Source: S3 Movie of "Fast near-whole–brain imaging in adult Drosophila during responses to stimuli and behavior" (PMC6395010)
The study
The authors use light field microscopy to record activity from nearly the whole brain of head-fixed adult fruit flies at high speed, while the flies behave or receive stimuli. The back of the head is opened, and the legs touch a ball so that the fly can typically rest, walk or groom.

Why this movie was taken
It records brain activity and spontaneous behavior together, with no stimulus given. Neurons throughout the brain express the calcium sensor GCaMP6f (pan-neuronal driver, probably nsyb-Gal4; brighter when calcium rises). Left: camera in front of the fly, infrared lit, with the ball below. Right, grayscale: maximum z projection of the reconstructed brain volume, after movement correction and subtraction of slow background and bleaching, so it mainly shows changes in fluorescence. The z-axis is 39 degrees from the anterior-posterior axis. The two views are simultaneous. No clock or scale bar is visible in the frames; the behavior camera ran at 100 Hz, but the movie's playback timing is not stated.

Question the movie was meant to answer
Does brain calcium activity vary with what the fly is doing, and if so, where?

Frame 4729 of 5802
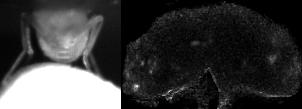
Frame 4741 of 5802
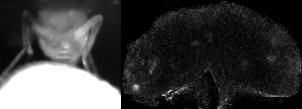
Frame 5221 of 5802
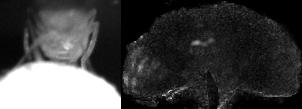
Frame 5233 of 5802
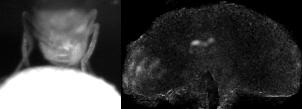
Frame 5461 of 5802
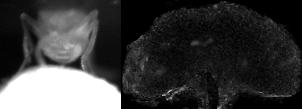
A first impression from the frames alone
A one-sided lateral streak accompanies or leads V-shaped flank bursts in a motionless fly. Seen: while the legs and ball are still, both flanks brighten in a sharp V (4472, 4637) without the midline chain rising. A vertical streak recurs on one side only: faint at 4472, strong at 4803 while the flanks are quiet, weak near 5300. By the notes it leads the flank bursts near 4840 and 5360. The V is narrower than the flank haze in stepping, so leg feedback does not explain it. Inference: one circuit event with a lateralised input, perhaps gnathal or proboscis and pharynx motor activity. Proboscis extension by resting flies is known from other work, but the proboscis is not visible here. The oddest feature is that the streak is unilateral while the V is bilateral.

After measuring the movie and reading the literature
One-sided brain streak appears while fly sweeps head
A vertical band of calcium signal on one side of one fly's brain flashed six times late in the recording, mostly while the front legs were moving over the head rather than in a still fly, it did not reliably precede the V-shaped activity around the gullet, and a similar band is already faintly visible in the paper's own grooming map.

Untested first: nothing in this movie shows which part of the head the legs touch, there is no calcium-insensitive control for this fly, and depth is lost in the projection. All counts come from one fly, with every tenth frame decoded.

The streak is real. On the right of the brain panel, between central brain and optic lobe, a blade-shaped band brightens six times (frames 4471, 4601, 4651, 4811, 5291, 5371), with contrast of 19 to 48 against a noise of 2.8. It separates as its own component. At 6 of 6 peaks no mirrored position exceeds 5.4, although the left brightens in walking. It does not follow the pulsating edge (r=0.01). The bilateral V is also real and rises while the protocerebral bridge is low.

Two parts of the finding fail. The streak starts before the V in only 2 of 6 events, coincides in one and trails in three; the lag test peaks at zero (p=0.19). And the fly is not motionless: at 6 of 6 peaks head-region leg motion is 6.4 to 9.0, against 2.7 in true rest, and the front legs shift over the face. The ball is still in five; 5291 has some ball motion. The proboscis was pushed in and glued, so extension is not available, though a fictive pharynx command is untested.

Does grooming cause the streak? The behaviour alone cannot say. Six events are few: shifted-time tests give p=0.08 for leg motion, 0.04 for sweeping without rubbing, 0.20 within the late part, and absence from rest is uninformative (p=0.56). Streak size does not follow leg motion, and one sweeping bout lacks it (4950-5060). The main support is the paper's Fig 2A groom map, which looks like this brain and carries a faint right-sided band here; it is probably the same recording, so not independent. The text names saddle, wedge and AMMC in grooming. Another fly's groom map in S5 Fig has a brighter, differently shaped one-sided band.

None of five other movies has a matching streak. S1 holds one one-sided tract event in a nearly still fly, which counts against a need for sweeping.

I put a grooming link at about 60% and sparse firing unrelated to sweeping at about 28%. DNx01 neurons that fire unequally when one antenna is touched make one-sidedness plausible, but I give unequal antennal contact only 25%. What is left as new is event timing in a single fly. The deposited volume and a view of the antennae would settle it.

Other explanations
R1 Sparse spontaneous firing of one lateral neuron or tract, unrelated to sweeping: about 28%. For: fixed shape, no relation to leg-motion amplitude, chance overlap with sweeping not excluded, a one-off one-sided tract in S1. Against: band in the groom map.
R2 Proboscis/pharynx motor event at rest (first reader): about 7%. Against: proboscis pushed in and glued, front legs moving at 6 of 6 peaks. A fictive motor command is untested.
R3 Motion, pumping or reconstruction artefact: about 5%. Pulsating edge (autocorrelation peak near 150 frames) correlates 0.01 with the streak, -0.17 with the V; the streak is interior and smooth, unlike S12 Fig artefacts. No GFP control of this fly.
The next two are questions separate from the cause:
R4 A mirror streak hidden by tilt or depth: about 20%. Against: symmetric rise in walking, 0 of 6 mirrored peaks. For: maximum projection loses depth, and the groom map has a different, lower left patch.
R5 Streak drives the V: about 5%; it leads in 2 of 6 events, lag p=0.19.

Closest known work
Nearest: PMC6395010 (source, opened): a similar band appears as groom > rest, AMMC/saddle/wedge named, one-sided single-neuron-like tracks shown in S13 for another fly. Left as new: single-event timing, 6 of 6 one-sidedness, loose relation to the V.
PMC9605690 (opened, passages): paired DNx01 antennal neurons are asymmetric when legs touch one antenna in head grooming. Same: one-sided activity in head grooming. Differs: neck-connective axons, identified cells, contact modelled; here an unidentified brain band and no contact measure.
PMC10168698 (opened, passages): same group regresses regions on walk, flail, groom; no one-sided groom streak in the passages returned.
PMC4599031, PMC7652415 (abstracts only): antennal chordotonal and brain interneurons that elicit antennal grooming; a possible circuit, not this signal.

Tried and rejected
Streak-to-V lead (2 of 6 events; p=0.19). Mirror streak (0 of 6 peaks). Coupling to the pulsating edge (r about 0). Repeated frames (none). Streak size against leg motion in still frames (none). 'Never in rest' as proof of grooming (dropped: p=0.56 with six events). Matching component in five other movies (none; one unlike event in S1). Absolute timing is not given because playback rate is unstated.

